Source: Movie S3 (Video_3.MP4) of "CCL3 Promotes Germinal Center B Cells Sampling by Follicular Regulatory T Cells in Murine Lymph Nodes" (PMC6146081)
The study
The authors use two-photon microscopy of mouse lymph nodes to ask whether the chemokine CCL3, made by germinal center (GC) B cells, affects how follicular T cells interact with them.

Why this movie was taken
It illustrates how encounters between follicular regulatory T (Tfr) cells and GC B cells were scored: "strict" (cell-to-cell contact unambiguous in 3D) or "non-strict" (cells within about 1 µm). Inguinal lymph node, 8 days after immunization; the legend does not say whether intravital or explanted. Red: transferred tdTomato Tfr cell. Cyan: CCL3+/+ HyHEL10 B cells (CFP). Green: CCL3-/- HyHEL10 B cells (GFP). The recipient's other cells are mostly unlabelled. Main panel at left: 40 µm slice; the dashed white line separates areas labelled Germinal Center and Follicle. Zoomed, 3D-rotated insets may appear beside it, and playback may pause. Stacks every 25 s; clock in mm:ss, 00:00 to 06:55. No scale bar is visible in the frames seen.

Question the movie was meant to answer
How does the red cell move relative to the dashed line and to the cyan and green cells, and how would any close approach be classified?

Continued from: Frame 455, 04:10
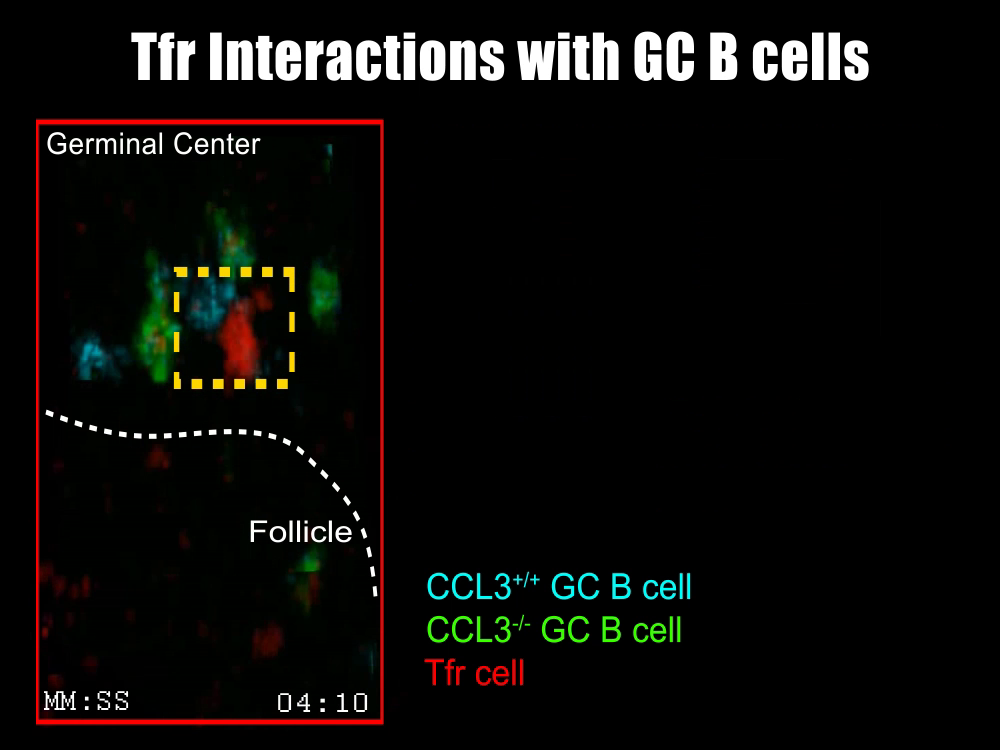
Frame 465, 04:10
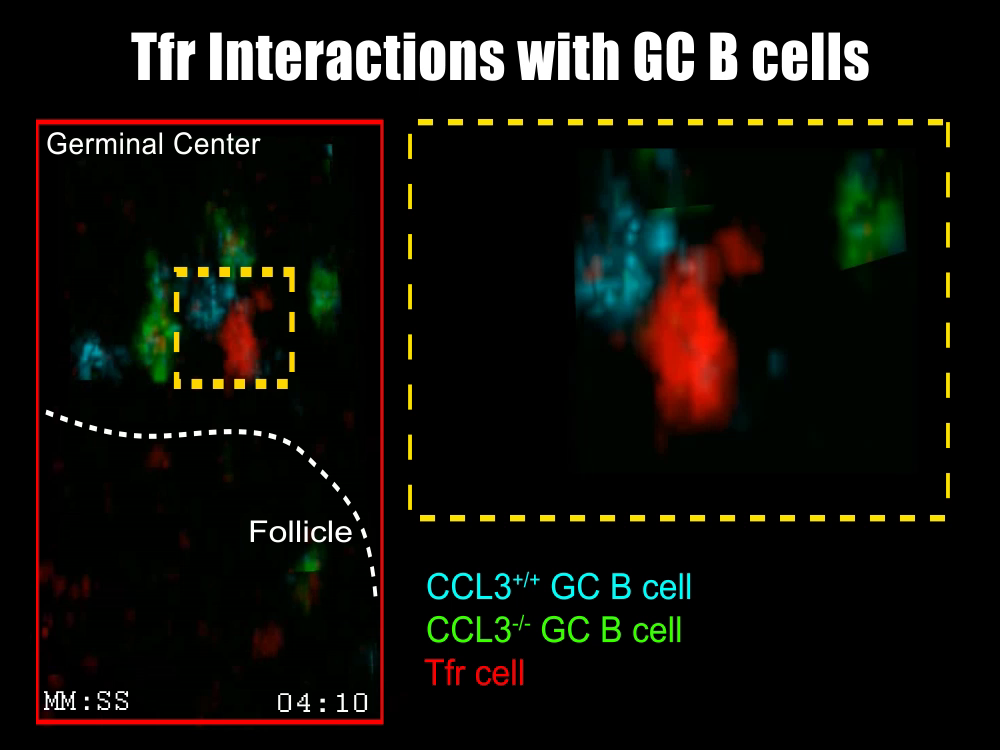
No biological time passes here, because the clock holds at 04:10 and only the pair is enlarged. The Tfr cell and the CCL3-competent B cell press together with no clear dark gap along the Tfr cell's narrower inner half. This strengthens the case for strict contact, though the paler mixed signal at the narrow end could be overlap in depth, so other angles are still needed.

The knob joins that narrow end through a dimmer neck, while the broad end faces the border. That fits a crawling T cell with its front toward the follicle and a tail still being drawn in. If so, the B cell touches the flank and rear rather than the leading edge, which suggests a brush in passing more than pursuit of a CCL3 source. Polarity read from one time point is a guess, however, and the next positions should test it.

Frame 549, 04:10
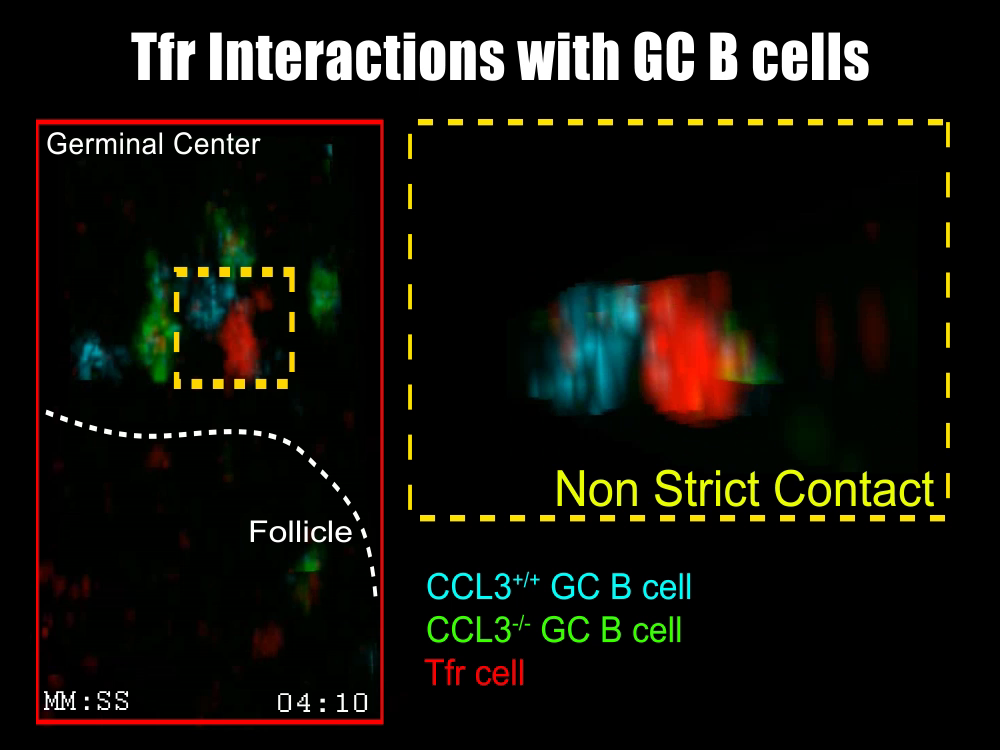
The Tfr cell and the CCL3-competent B cell are very close neighbours rather than proven contact partners, and the authors score the pair as "Non Strict Contact". The clock still holds at 04:10, so neither cell has moved. Their flanks abut or overlap in most orientations, but the last view opens a thin dark seam between the bodies, narrowest at one end. The pale mixed signal is therefore probably overlap in depth, and my reading of a strengthening case for strict contact was too generous. Thin membrane folds or microvilli could still span such a seam undetected.

A small GFP-positive piece beside the Tfr cell's other flank in this view is probably CCL3-deficient material at a different position along the line of sight, and is not evidence of a new contact.

Each genotype has now had one strict and one non-strict encounter with this Tfr cell. Being close to a CCL3-competent cell did not guarantee contact, and lacking CCL3 did not prevent it, though four chosen examples cannot measure a difference in frequency.

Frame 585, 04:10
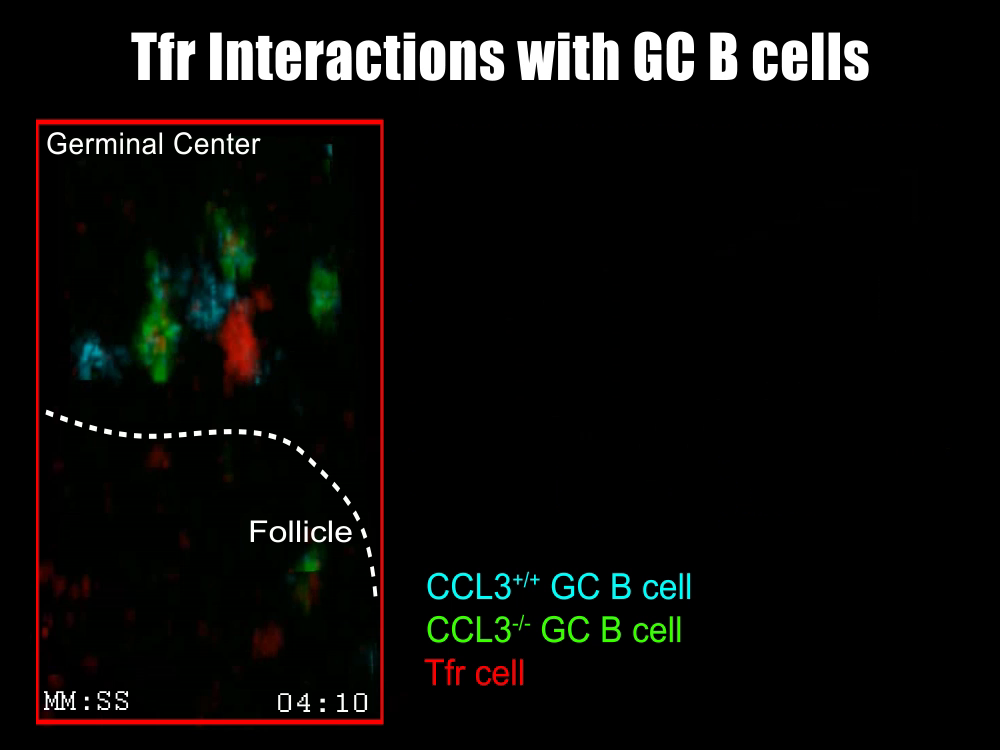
The Tfr cell has not moved: the clock still holds at 04:10, and only the enlarged view and its box have gone. Whether this near approach becomes contact, as the one at 02:55 did, or ends with the Tfr cell crawling past, depends on the next time points.

The uncovered surroundings show the Tfr cell's narrow inner end against the CCL3-competent B cell, while dark tissue, presumably filled with unlabelled cells, separates its main body from the CCL3-deficient cells. The pair looks joined in this projection yet was scored non-strict in 3D, so flat views overstate contact in such crowded tissue.

The small GFP-positive piece seen during rotation was the cut-off edge of the CCL3-deficient cell on the Tfr cell's opposite flank: it swung behind the Tfr cell as the volume turned, yet here a wide dark gap separates that cell from it. The CCL3-deficient cell contacted at 03:20 instead adjoins the far, inner side of the CCL3-competent cell. With both genotypes packed this closely, secreted CCL3 would probably spread across both, making a cell-specific cue hard to infer from position alone.

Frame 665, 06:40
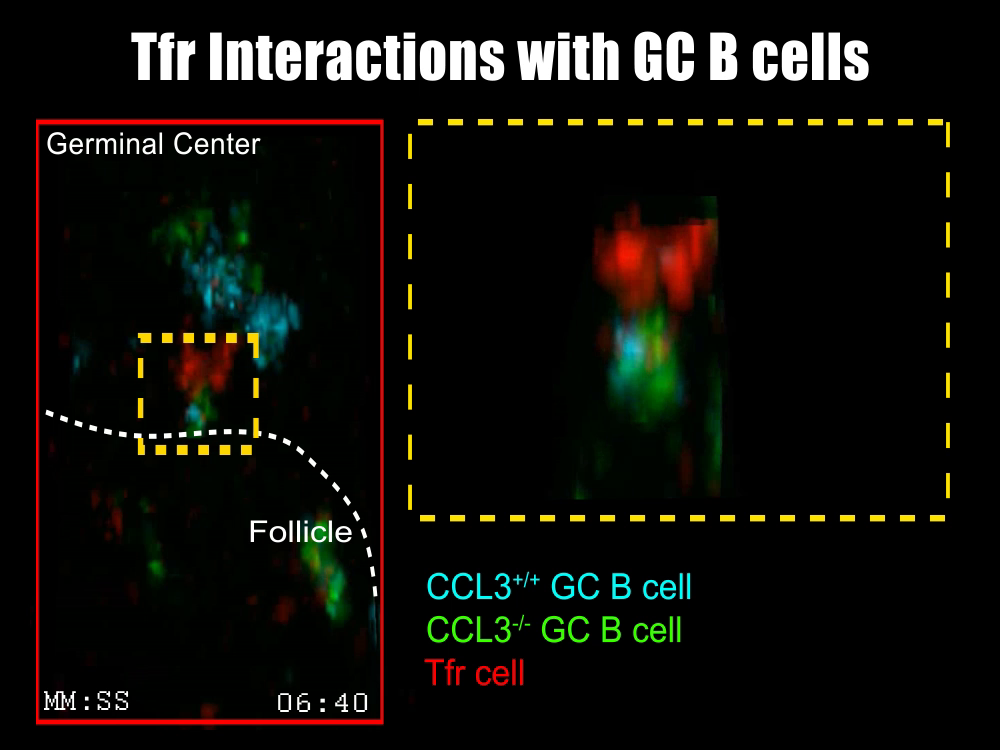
The Tfr cell lingered against CCL3-competent B cells, then crawled sideways along the inner side of the border and met a GFP-rich B cell coming the other way. Its signal overlaps or abuts CCL3-competent cells in every time point from 04:35 to 06:15, so this apparent association lasted about 100 seconds or more, at least as long as either earlier strict contact. It would fit local CCL3 attraction, but crowding or chance could also explain it, and this stretch was not rotated or scored. The cell first edged slightly toward the border, as its shape at 04:10 suggested, but turned aside without re-entering the follicle; at 06:15 it stretched away with one end still against those cells.

The partner probably did more of the approaching this time. A CCL3-deficient cell deeper in the germinal center moved toward the border from 05:00 on, dim GFP signal appeared at the border by 05:50, and a faint strand reached the Tfr tip at 06:15. A straight rendering edge dims B cell signals near the border up to about 05:25, so that link is likely rather than certain.

By 06:40 the Tfr cell is forked, its joined end meeting a GFP-rich, partly CFP-positive cluster that may be two adjoining B cells. It abuts the GFP-rich part in one orientation, but a dim seam appears in the next, leaving strict contact unsettled.

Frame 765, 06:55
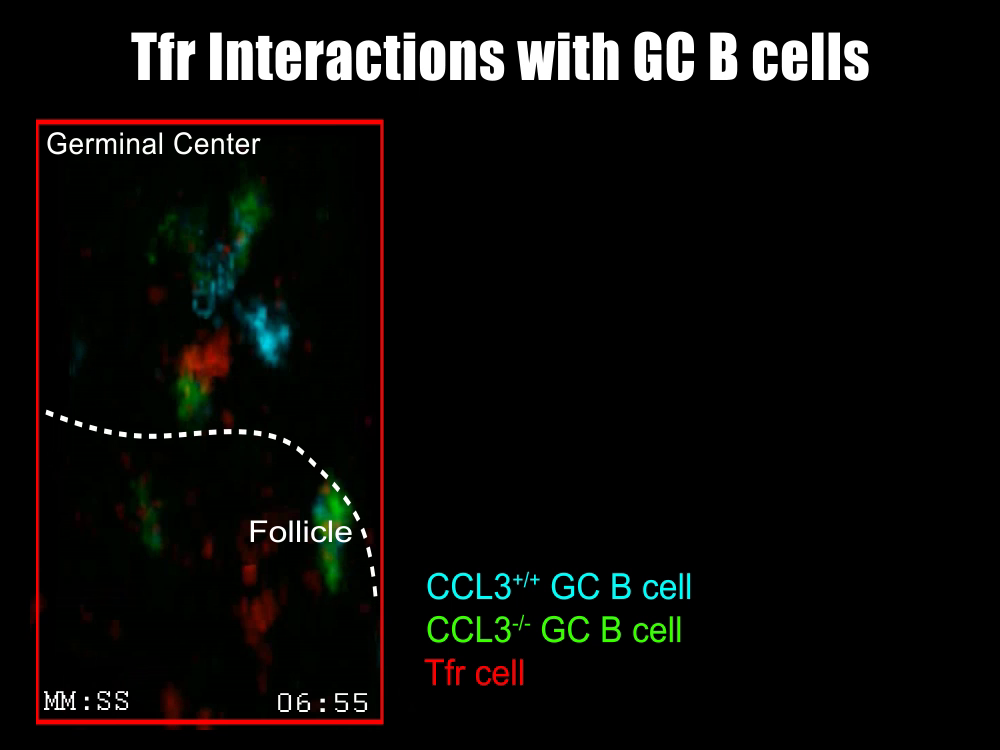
The Tfr cell ends the movie inside the germinal center, still against the B cell it met near the border, and the authors score this meeting as "Strict Contact". While the clock held at 06:40, its lower end abutted the GFP-rich cluster from several angles, so the seam I noted earlier did not separate them all round.

By 06:55 the forked limbs have drawn into a compact body, and the partner lies slightly farther from the border, still joined to it. The Tfr cell probably retracted protrusions while keeping contact, but membrane adhesion is not shown, and the movie ends before the contact's duration can be known. The partner now looks mostly GFP-positive with little CFP, so it is probably CCL3-deficient, with the CFP signal from an adjoining cell or fragment. If it is the cell that moved down to the border, it is not the one contacted at 03:20.

In the authors' scores, this Tfr cell then made strict contact once with a CCL3-competent cell and twice with CCL3-deficient cells, plus one non-strict approach to each. The longer stay beside CCL3-competent cells from 04:35 to 06:15 was left unscored, so this tally cannot be read as a preference. A B cell's own CCL3 is dispensable for contact; whether it changes contact frequency needs many scored encounters.

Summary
In a germinal center, Tfr cells restrain B cell responses, probably in part through direct contact, so a crawling Tfr cell's path helps decide which B cells it can regulate. Here one Tfr cell, stretched through the follicle toward the border at 00:00, gathered itself across the border by 00:25, entered the germinal center by 01:40 and reached a CCL3-competent B cell. It crawled deeper and was separate by 02:55, lying beside a CCL3-deficient B cell without resolved contact. By 03:20 it had closed that gap and made contact while starting to draw back toward the border; by 03:45 its body had let go, and by 04:10 it lay beside another CCL3-competent cell. It stayed against such cells, in projection, until 06:15, then moved along the inner side of the border. By 06:40 it met a GFP-rich, probably CCL3-deficient, B cell and was still against it at 06:55. The Tfr cell did most of the moving in the early encounters, probably by protruding at its front and retracting its rear; in the last one the B cell probably came toward it as well. Suppression was not measured.

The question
The movie answers this partly. The Tfr cell clearly crossed from follicle into germinal center between 00:00 and 01:40 and did not return. The authors' scores were strict with a CCL3-competent cell (01:40), non-strict then strict with what appears to be the same CCL3-deficient cell (02:55, 03:20), non-strict with a CCL3-competent cell (04:10), and strict with a GFP-rich partner (06:40). Rotated views mostly support these calls, but the 03:20 and 06:40 contacts keep dim seams at some angles, and the last partner has adjoining CFP signal. The stay against CCL3-competent cells from 04:35 to 06:15 was neither rotated nor scored. Contact did not require the B cell's own CCL3; whether CCL3 changes contact frequency is not answered.

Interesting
1. The first strict contact lasted under 100 seconds and the second under about 75, and a near approach became contact in 25 seconds. The Tfr cell may sample B cells serially. I am fairly confident of these bounds, which the 25-second sampling sets, but not that such contacts signal. Faster imaging of many cells with a calcium reporter could test this.

2. A Tomato patch covered the CCL3-deficient B cell at 03:20 only: it was absent at 02:55 and gone by 03:45, when an arc of Tomato pieces still reached from the Tfr cell toward that B cell. A withdrawn Tfr process is the likelier reading, with separate Tomato material possible; confidence is modest. A membrane-targeted label with finer depth sampling, and sorting B cells for Tfr membrane proteins, could distinguish process, debris and transfer.

3. After entering, the Tfr cell turned back toward the border yet stayed inside, and its longest apparent association, about 100 seconds or more, was with CCL3-competent cells. Local cues, crowding or chance could explain this; confidence is low for one track seen in projection. Comparing many tracks with randomized paths, in nodes whose B cells all have or all lack CCL3 and with CCR1- or CCR5-deficient Tfr cells, could test it.

